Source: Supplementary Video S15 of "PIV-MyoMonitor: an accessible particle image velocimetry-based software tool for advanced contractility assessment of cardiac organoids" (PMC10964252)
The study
The authors build software that measures motion in videos of beating heart-cell models by matching image patterns between consecutive frames. They apply it to cardiac organoids grown from human induced pluripotent stem cells (line SCVI-111 here) and to the drug isoprenaline, a β-adrenergic agonist.

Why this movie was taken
It is a software output from the drug experiment. Day 30 organoids were filmed before, after 15 min in isoprenaline, and 1 day after withdrawal; which condition this is is not stated. Right: transmitted-light video of one organoid, unlabelled, with a scale bar whose value is hard to read. Left: its contraction-relaxation velocity (µm/s) against time (s), without axis numbers. Red circles mark points the software calls contraction peaks, green circles relaxation peaks, blue circles start and end points; numbers label the peaks. A vertical green bar is the time cursor. Frame interval and duration are not given.

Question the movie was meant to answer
How does the organoid move during the recording, and how do the marked points on the trace relate to visible movement?

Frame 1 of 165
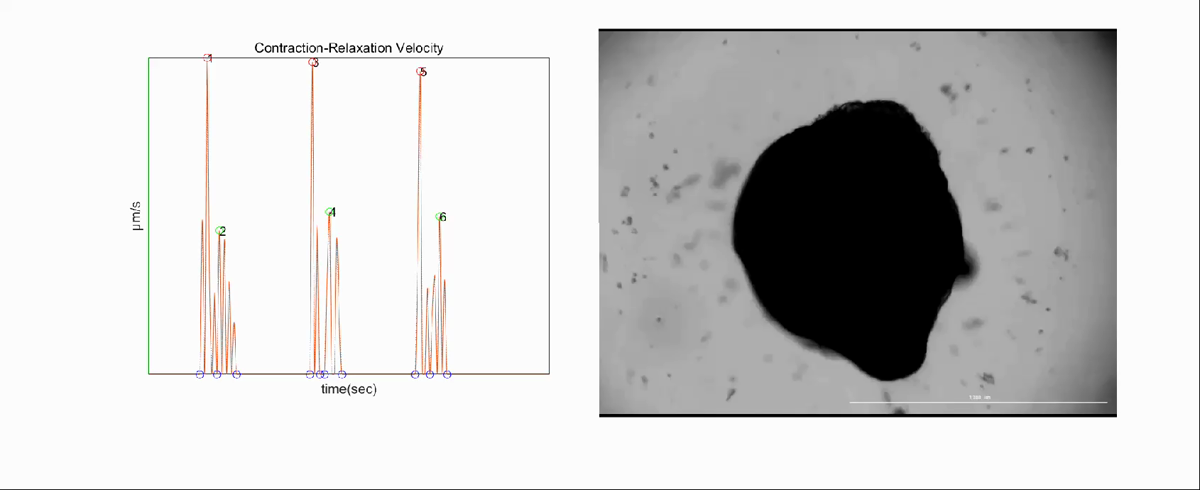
The organoid is a compact ball of heart tissue grown from human pluripotent stem cells. In such tissue, cardiomyocytes are typically coupled by gap junctions, so an action potential starting in spontaneously active cells spreads through the mass. Calcium enters each cell, triggers further release from the sarcoplasmic reticulum and makes the sarcomeres shorten; calcium reuptake and elastic recoil then return the tissue to its resting shape. Isoprenaline, through β-receptors, cAMP and PKA, usually quickens the beat and speeds relaxation, but this recording's drug condition is not stated.

The tissue is too thick to transmit light, so its inner cells are hidden and its beating can be read only at the margin, where the slightly ragged, more translucent upper rim and the small bulge on one flank offer texture to track.

The organoid is probably at rest now, between beats: the time cursor sits at the start, where the velocity trace is flat at baseline. The already plotted trace predicts three almost evenly spaced beats, suggesting a steady pacemaker. In each, the marked contraction peak is about twice as fast as the relaxation peak, and relaxation is broken into several spikes. Whether these are real stepwise recoil or tracking noise remains to be seen.

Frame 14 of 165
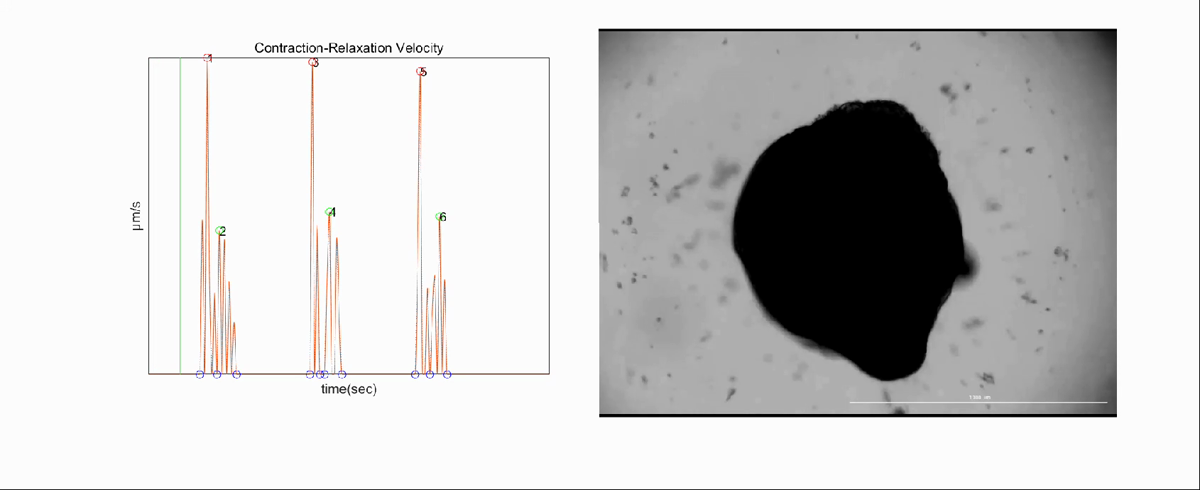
The organoid stays at rest: its ragged upper rim, flank bulge and lower lobe hold the same outline throughout, while the time cursor travels along the flat baseline and stops short of the first contraction. This supports the earlier reading that the recording opens between beats, and it shows that the flat trace matches tissue that really is still, at least at the margin, the only place where motion can be read.

Mechanical quiet need not mean electrical quiet. In spontaneously beating stem-cell-derived cardiomyocytes, membrane currents and calcium cycling usually depolarise the cells slowly between beats until they reach threshold, while cytosolic calcium stays too low to engage the sarcomeres. Something like this is probably under way here, but transmitted light cannot show it. The still outline also gives a resting shape against which the coming contraction can be judged.

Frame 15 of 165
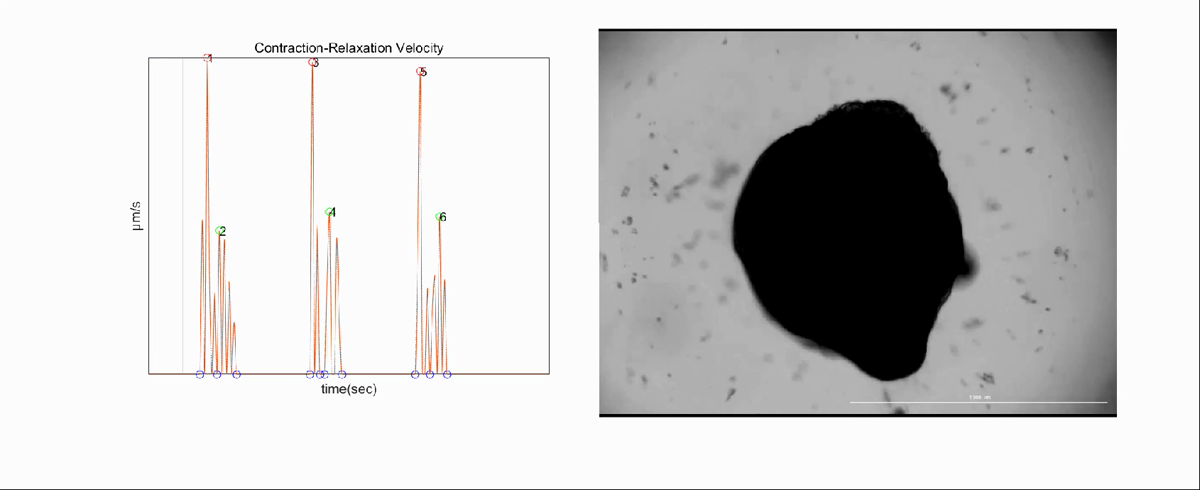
The organoid is still in diastole: the ragged upper rim, the flank bulge and the slope between them keep the same outline from one frame to the next, and the cursor has moved only one small step along the flat baseline, still short of the first marked start point. No synchronised shortening has reached the margin yet, so most sarcomeres there are probably still relaxed, with cytosolic calcium low. The slight change in background brightness covers the whole field and does not indicate tissue movement.

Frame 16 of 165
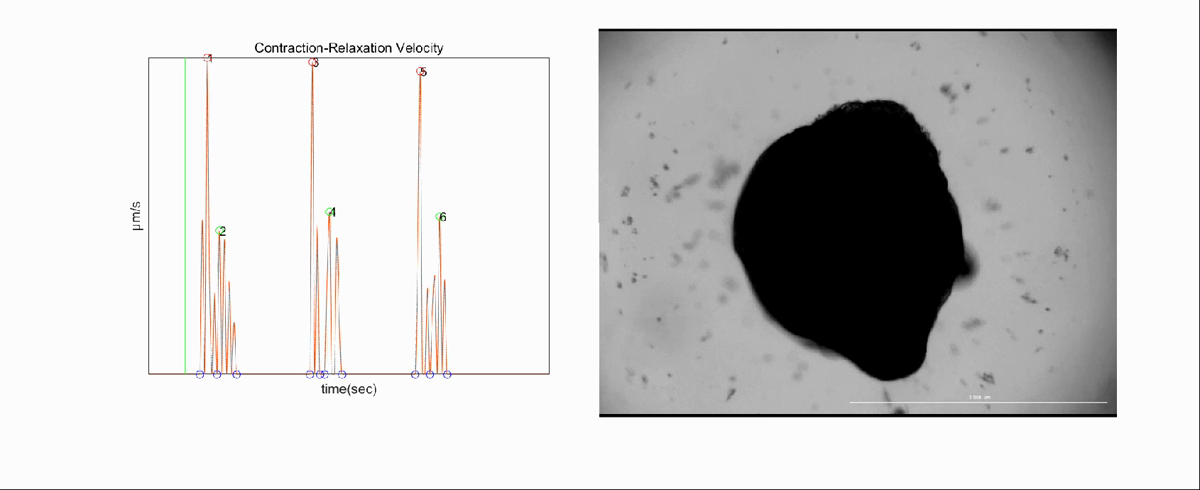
The organoid remains in diastole. Its smooth flank opposite the bulge, including the thin translucent fringe along the lower part, keeps the same outline as in the previous frame, and so does the ragged upper rim. The stillness therefore extends to both sides of the tissue, which argues against a local contraction already pulling on one part of the margin while another rests. A small movement deep inside the opaque mass would still be hidden.

The cursor remains on the flat baseline, just before the first marked start point, so trace and tissue continue to agree. The pacemaking cells are probably still drifting toward threshold, with no calcium release yet large enough to shorten the coupled tissue visibly. The slightly crisper grain across the field is a video-compression change, not tissue movement.

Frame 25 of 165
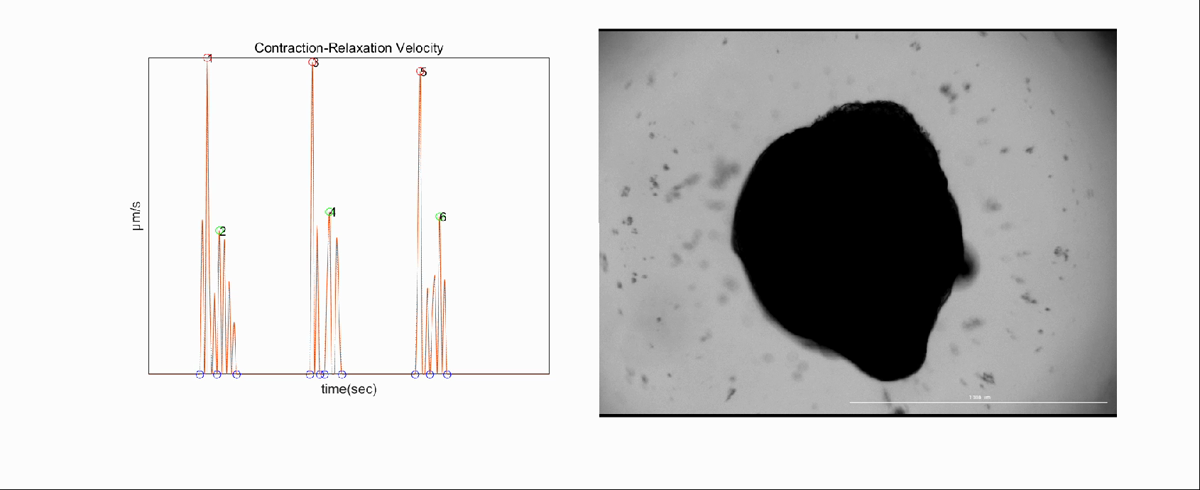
The organoid leaves diastole and begins its first beat. After holding still up to the first marked start point, its margin deforms in one step, just after the cursor reaches the small first spike: the slope between the smooth flank and the ragged upper rim becomes more indented, the flank opposite the bulge pushes out by a similar amount, and the rim begins to drop. The lower lobe and the bulge shift outward too, but less than half as far as the rim. The current frame then repeats the previous tissue image, so it adds no further movement.

The cursor cannot be seen now; from its pace it should be near contraction peak 1, probably hidden by the trace. The marked start therefore fits the end of visible rest, and the small spike matches a real first step of shortening.

Underneath, an action potential has probably spread through the coupled cardiomyocytes and triggered calcium release, engaging their sarcomeres. Because tissue is nearly incompressible, shortening along one direction can draw in part of the margin while pushing another out. The uneven response could reflect patchy or differently aligned muscle, or stiffer non-muscle regions.

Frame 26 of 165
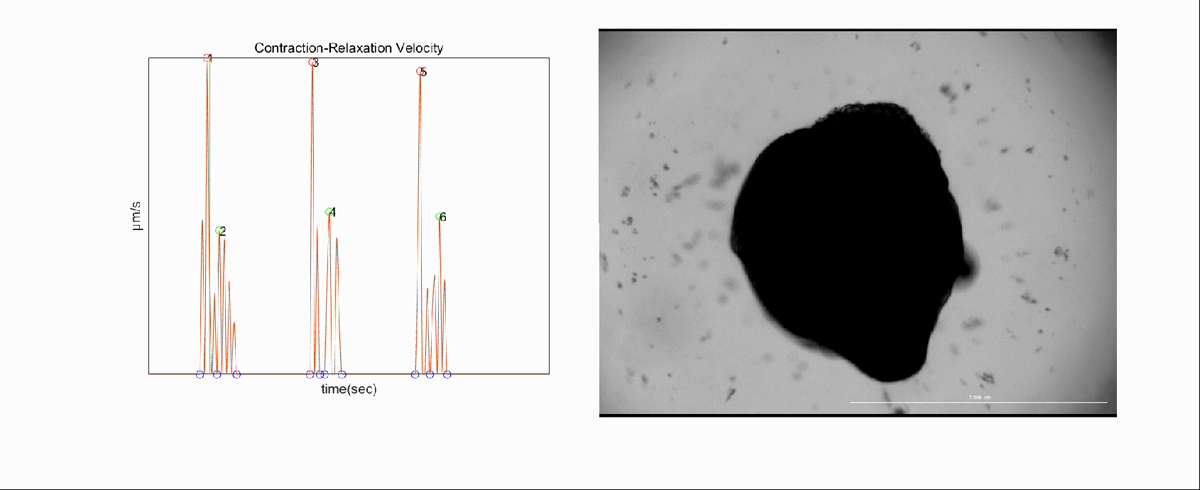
The organoid is contracting, and this step carries most of the beat's inward pull. Its ragged upper rim and the slope beside it are drawn toward the body, while the flank opposite the bulge pushes outward into a sharper corner and the shoulder between rim and bulge also moves out, deepening the notch there. The lower lobe shifts outward nearly half as far as the rim drops, and the bulge about a third as far. The floating debris stays in place, so the field is not drifting; the body changes shape and also shifts slightly toward the lobe.

Calcium-activated sarcomeres have probably shortened most strongly along the axis running down from the rim, squeezing the nearly incompressible tissue sideways. Bulging of a weaker or passive region, or some rotation out of the focal plane, could also contribute. The rim's drop is only about 1% of the organoid's height.

The cursor now shows just past contraction peak 1, so this marked peak coincides with real inward movement. Peak velocity is not peak shortening: the tissue can keep contracting as it slows, so relaxation need not have begun.

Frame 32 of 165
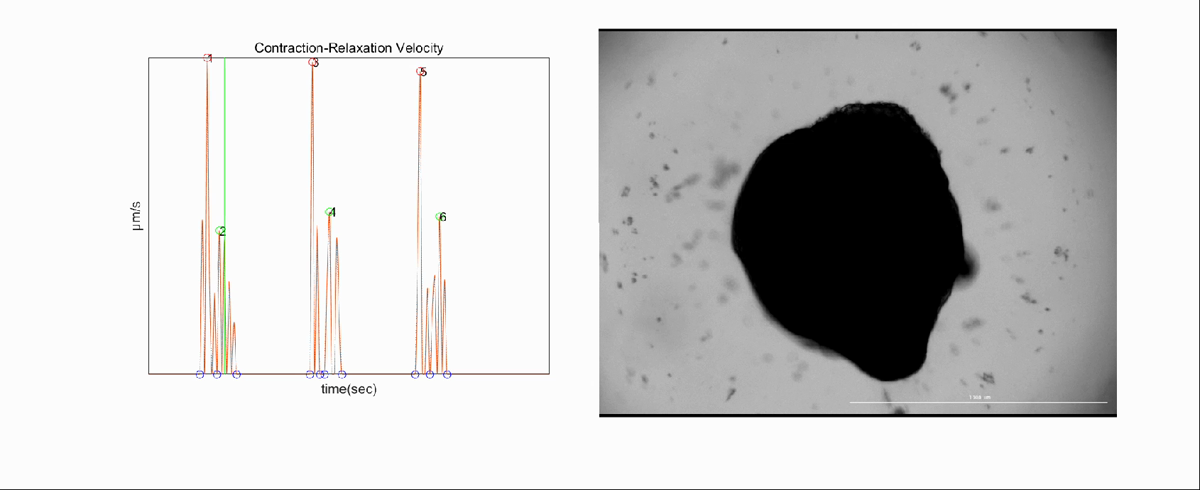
The organoid passes from contraction into relaxation, and its regions do not let go together. The rim and the shoulder between rim and bulge first creep slightly further into the squeeze. Around the blue point between peaks 1 and 2, the lower lobe and the flank opposite the bulge then begin to recoil while the rim is still almost fully drawn in. By now the lobe has lost about two-thirds of its displacement and the flank about half, but the rim only about a fifth and the shoulder barely a tenth. Peak 2 thus marks fast early recoil, chiefly of lobe and flank, rather than the return to rest.

Underneath, SERCA and sodium-calcium exchange are probably lowering cytosolic calcium, letting crossbridges detach while stretched matrix and titin push the tissue back. Regions could differ in when calcium falls, or the muscle below the rim could keep pulling longer; an elastic body that shifts as it relaxes could also give part of this order.

The spikes are spaced about two cursor steps apart because the tissue image repeats in every other frame here: each spike matches a real step of movement, and each drop to baseline a repeated image. The muscle itself need not recoil in steps.

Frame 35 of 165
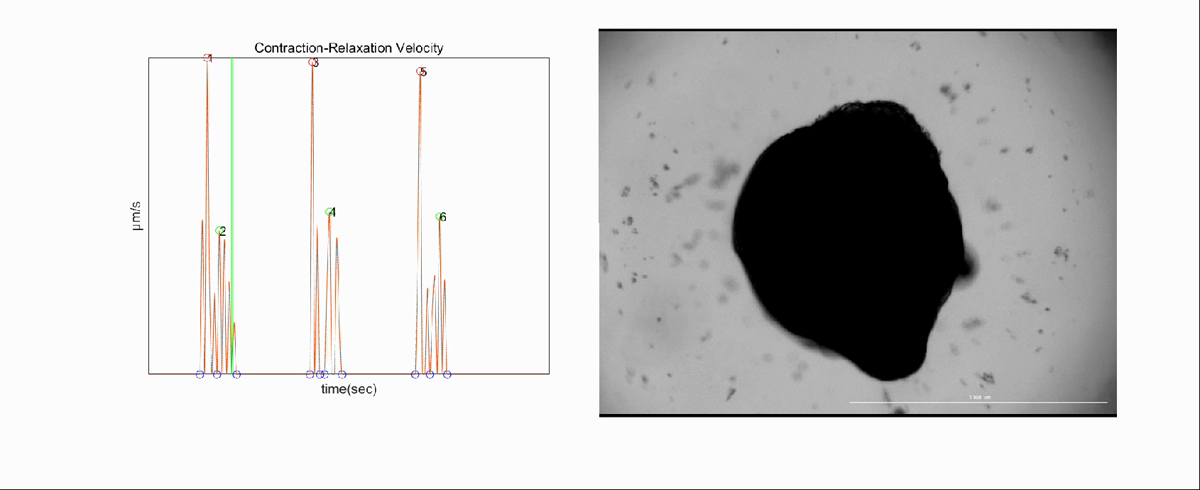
The organoid keeps relaxing, and the recoil now reaches the rim. The ragged upper rim moves back outward in two similar steps, from about four-fifths of its squeeze to less than a third, with a repeated tissue image between them. The flank opposite the bulge draws in by a smaller amount because it started earlier and is already well on its way back, and the lower lobe is nearly home. The shoulder between rim and bulge lags, with roughly half of its displacement left. Rim, flank and lobe are thus reversing the squeeze of the contraction one after another.

The cursor passes the third relaxation spike and nears the last, smallest one. The spikes decrease although the rim is moving fastest now, probably because they pool the whole tracked margin and the lobe and flank are running down. As calcium falls, fewer crossbridges probably remain attached, and the stretched matrix and titin have less stored strain left to release.

The flank still keeps a faint corner just before the marked end point. Relaxation may therefore finish with a creep too slow for the software to register; the next frames can test this.

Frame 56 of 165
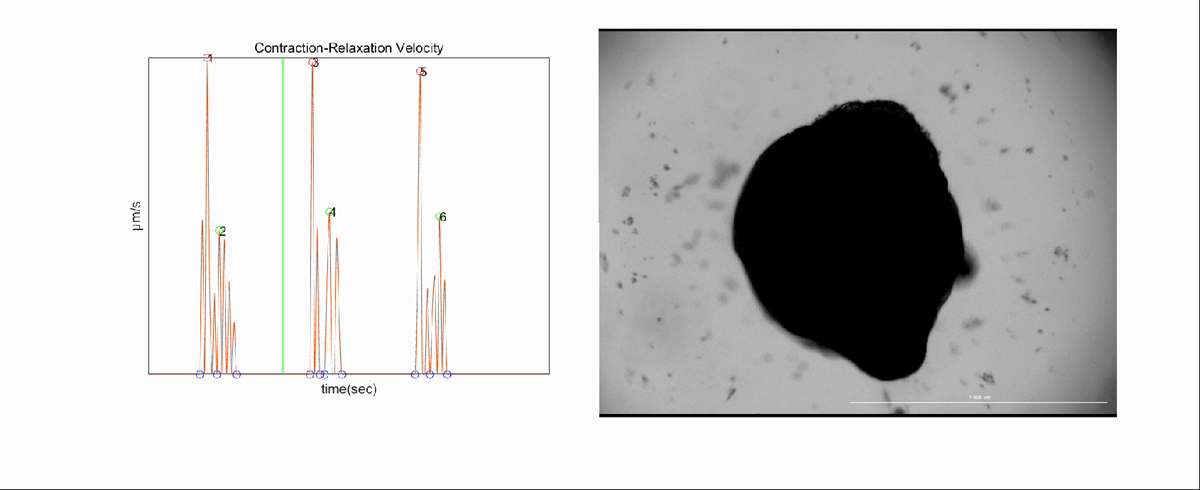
The organoid finishes its first relaxation with a slow creep and settles into diastole. When the cursor passes the end point that follows peak 2, the rim is still about a tenth of its squeeze short of rest, the flank opposite the bulge slightly more and the shoulder between rim and bulge about a quarter. Over the following frames all three ease back smoothly, ever more slowly, while the trace runs flat. The marked end point therefore fits the end of fast recoil, not the full return to resting shape: the creep is too slow for the software's frame-to-frame measure.

A fading tail like this could be viscoelastic return of the matrix and passive tissue, or the last calcium-bound crossbridges letting go; the margin cannot tell these apart.

The plotted trace puts fast movement in about a third of the cycle and near-rest in the other two-thirds. By the end of this interval most crossbridges have probably detached and cytosolic calcium is low, while the sarcoplasmic reticulum is refilled and its release channels and the membrane's ion channels recover. Pacemaking cells are probably drifting toward threshold again. The long pause alone cannot reveal the drug condition, since the time axis has no numbers.

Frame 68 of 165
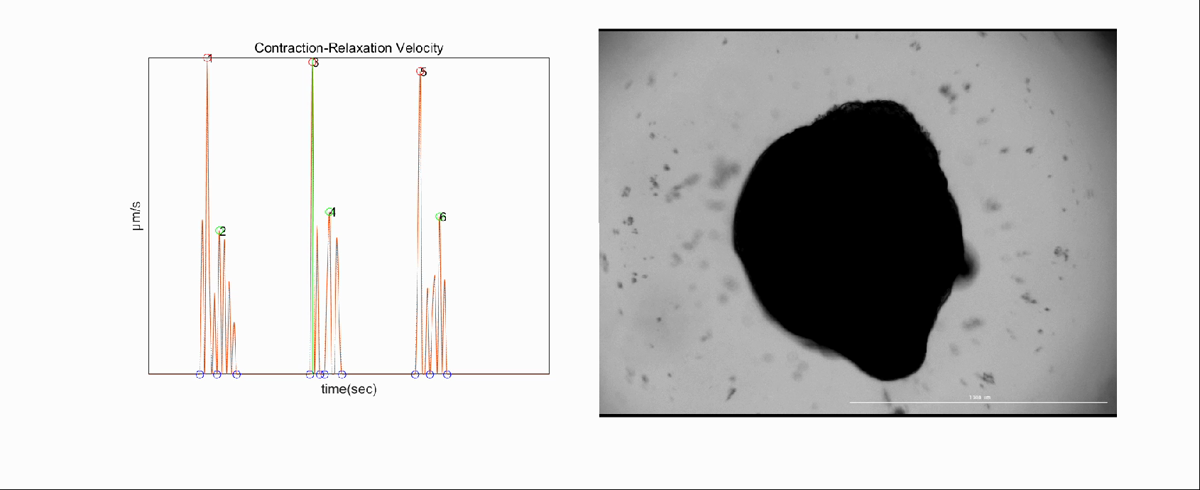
The organoid stays in diastole for nearly all of this interval and has probably only just been triggered into its second beat. While the cursor runs along the flat baseline, the rim, flank and bulge hold close to their resting outline, with only the last trace of slow creep. As the cursor reaches the marked start point, the slope between flank and rim indents very slightly and the rim drops even less; the current frame repeats that image. This is at most the foot of the contraction.

The cursor now overlaps contraction peak 3, yet the inward pull itself has not appeared. The trace therefore seems to lead the visible deformation slightly, as it did at peak 1, where the clear squeeze appeared just after the peak. Each velocity comes from a pair of frames, so a one-frame offset between cursor and video could explain this; the next frames should show whether the squeeze follows.

Peaks 1, 3 and 5 are almost evenly spaced, which supports a regular pacemaker. Peak 3 lacks the small leading spike of the first beat, more likely a matter of when frames sampled the upstroke than a new contraction mechanism.

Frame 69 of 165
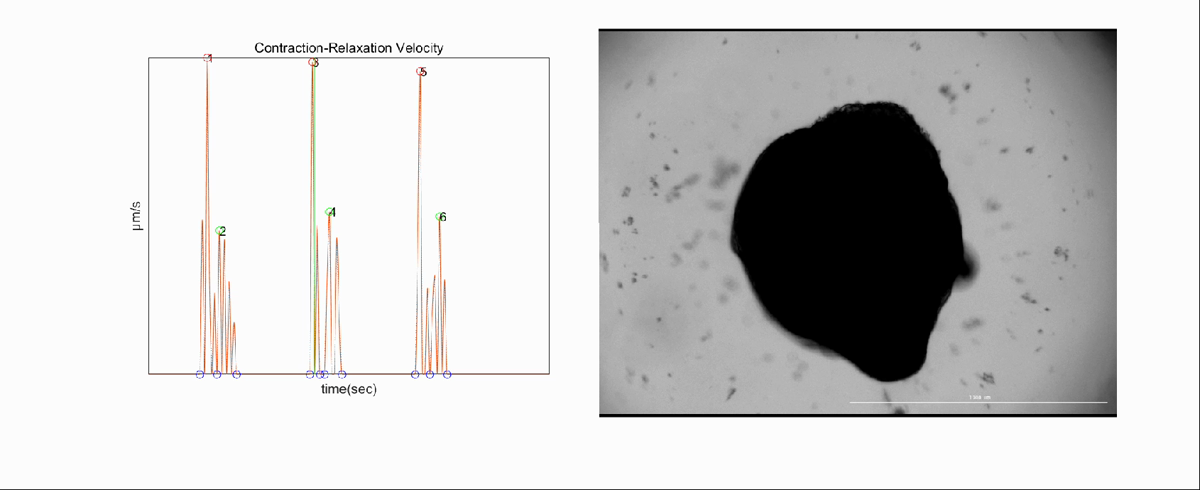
The organoid makes its second contraction, and about three-quarters of the rim's squeeze arrives in this single frame step. The ragged upper rim drops toward the body, the slope beside it becomes more indented, and the opposite flank pushes out into a corner with a thin, translucent edge. The lower lobe and the bulge also shift outward, by less than half the rim's movement. The shoulder between rim and bulge has made only part of its outward move, so the contraction is not quite finished. The nearby debris stays put.

This is the same deformation as in the first beat, so the pattern probably reflects fixed tissue architecture: the same aligned muscle pulls and the same softer or less muscular flank yields each time. Such rapid, coordinated movement fits an action potential spreading quickly through coupled cardiomyocytes. In both beats the slope and flank move early and the shoulder late, which could mean uneven activation but also mechanical pull passed across the body.

The cursor is now just past contraction peak 3, so the squeeze follows the marked peak by one frame, as in the first beat. That supports a frame-pair offset rather than a true delay between trace and tissue.

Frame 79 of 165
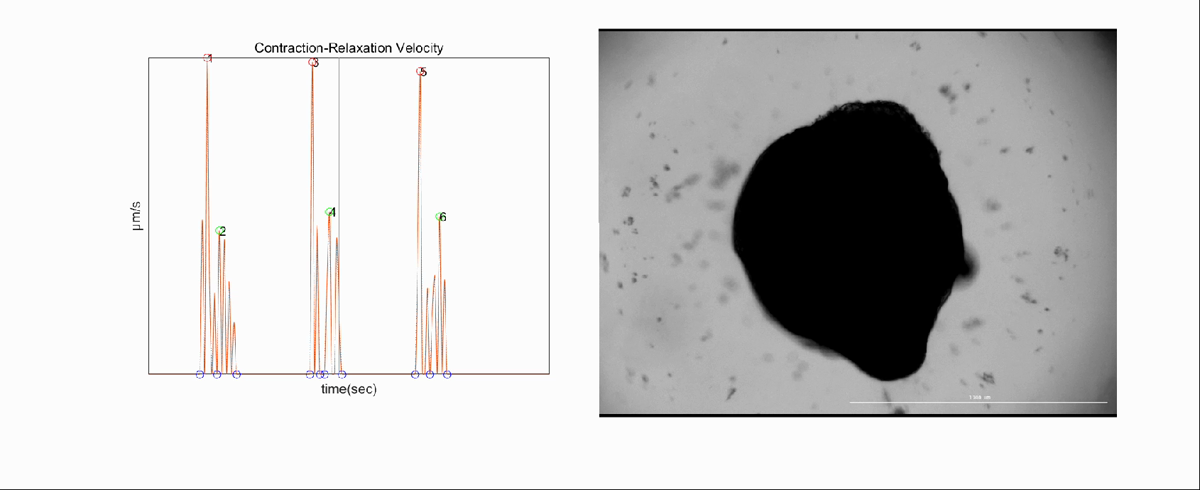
The organoid completes its second squeeze and then relaxes region by region. The small spike after peak 3 matches a second, real step of contraction, in which the rim drops its remaining quarter and the shoulder between rim and bulge pushes out. Between the two close blue points, the lower lobe and the flank opposite the bulge already start back while the rim stays drawn in. Two successive steps around peak 4 then return most of the lobe and flank and part of the rim. The rim lifts most in the last step, by the final spike, when it keeps about a quarter of its squeeze and the shoulder about half. The recoil is again slower than the contraction and trails its marked peak by about a frame.

The rim's brief hold is probably peak shortening, with calcium-activated crossbridges balancing the elastic load until calcium removal lets them detach. Because other regions already recoil during it, the hold belongs to part of the tissue, not the whole.

This relaxation has fewer, broader spikes than the first because the images repeat in a different pattern: two moving steps in succession, then three identical images. That favours uneven frame sampling over a change in the muscle. A little recoil remains at rim and shoulder.

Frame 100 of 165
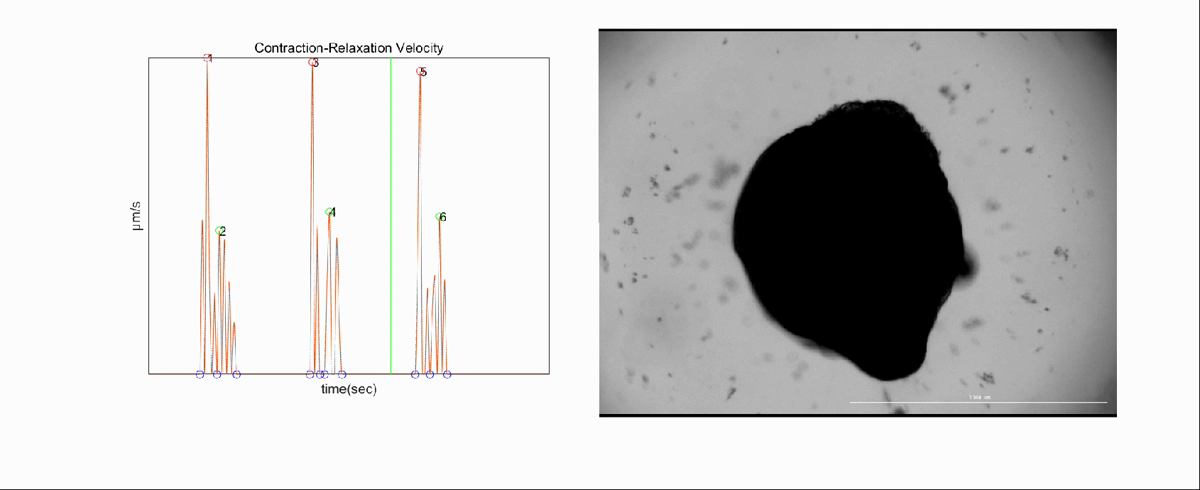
The organoid returns to diastole after its second beat, finishing with the same slow creep as the first. The small recoil left over arrives first: the rim and the shoulder between rim and bulge ease outward in one more modest step as the cursor reaches the end point following peak 4. They then drift back by ever smaller amounts while the cursor runs along flat baseline, and by the current frame the outline is close to its resting shape. The end point again marks the end of fast recoil rather than complete rest.

That the tail repeats makes it a property of the tissue, probably viscoelastic return of matrix and passive cells or slow release of the last crossbridges, rather than chance flicker.

The cursor is now about two-thirds of the way through the pause. On the plotted trace this pause is almost as long as the previous one, which fits a pacemaker whose drift to threshold takes about the same time each cycle. Underneath, low cytosolic calcium probably keeps most crossbridges detached while release channels recover and the pacemaking cells depolarise again, none of which transmitted light can show.

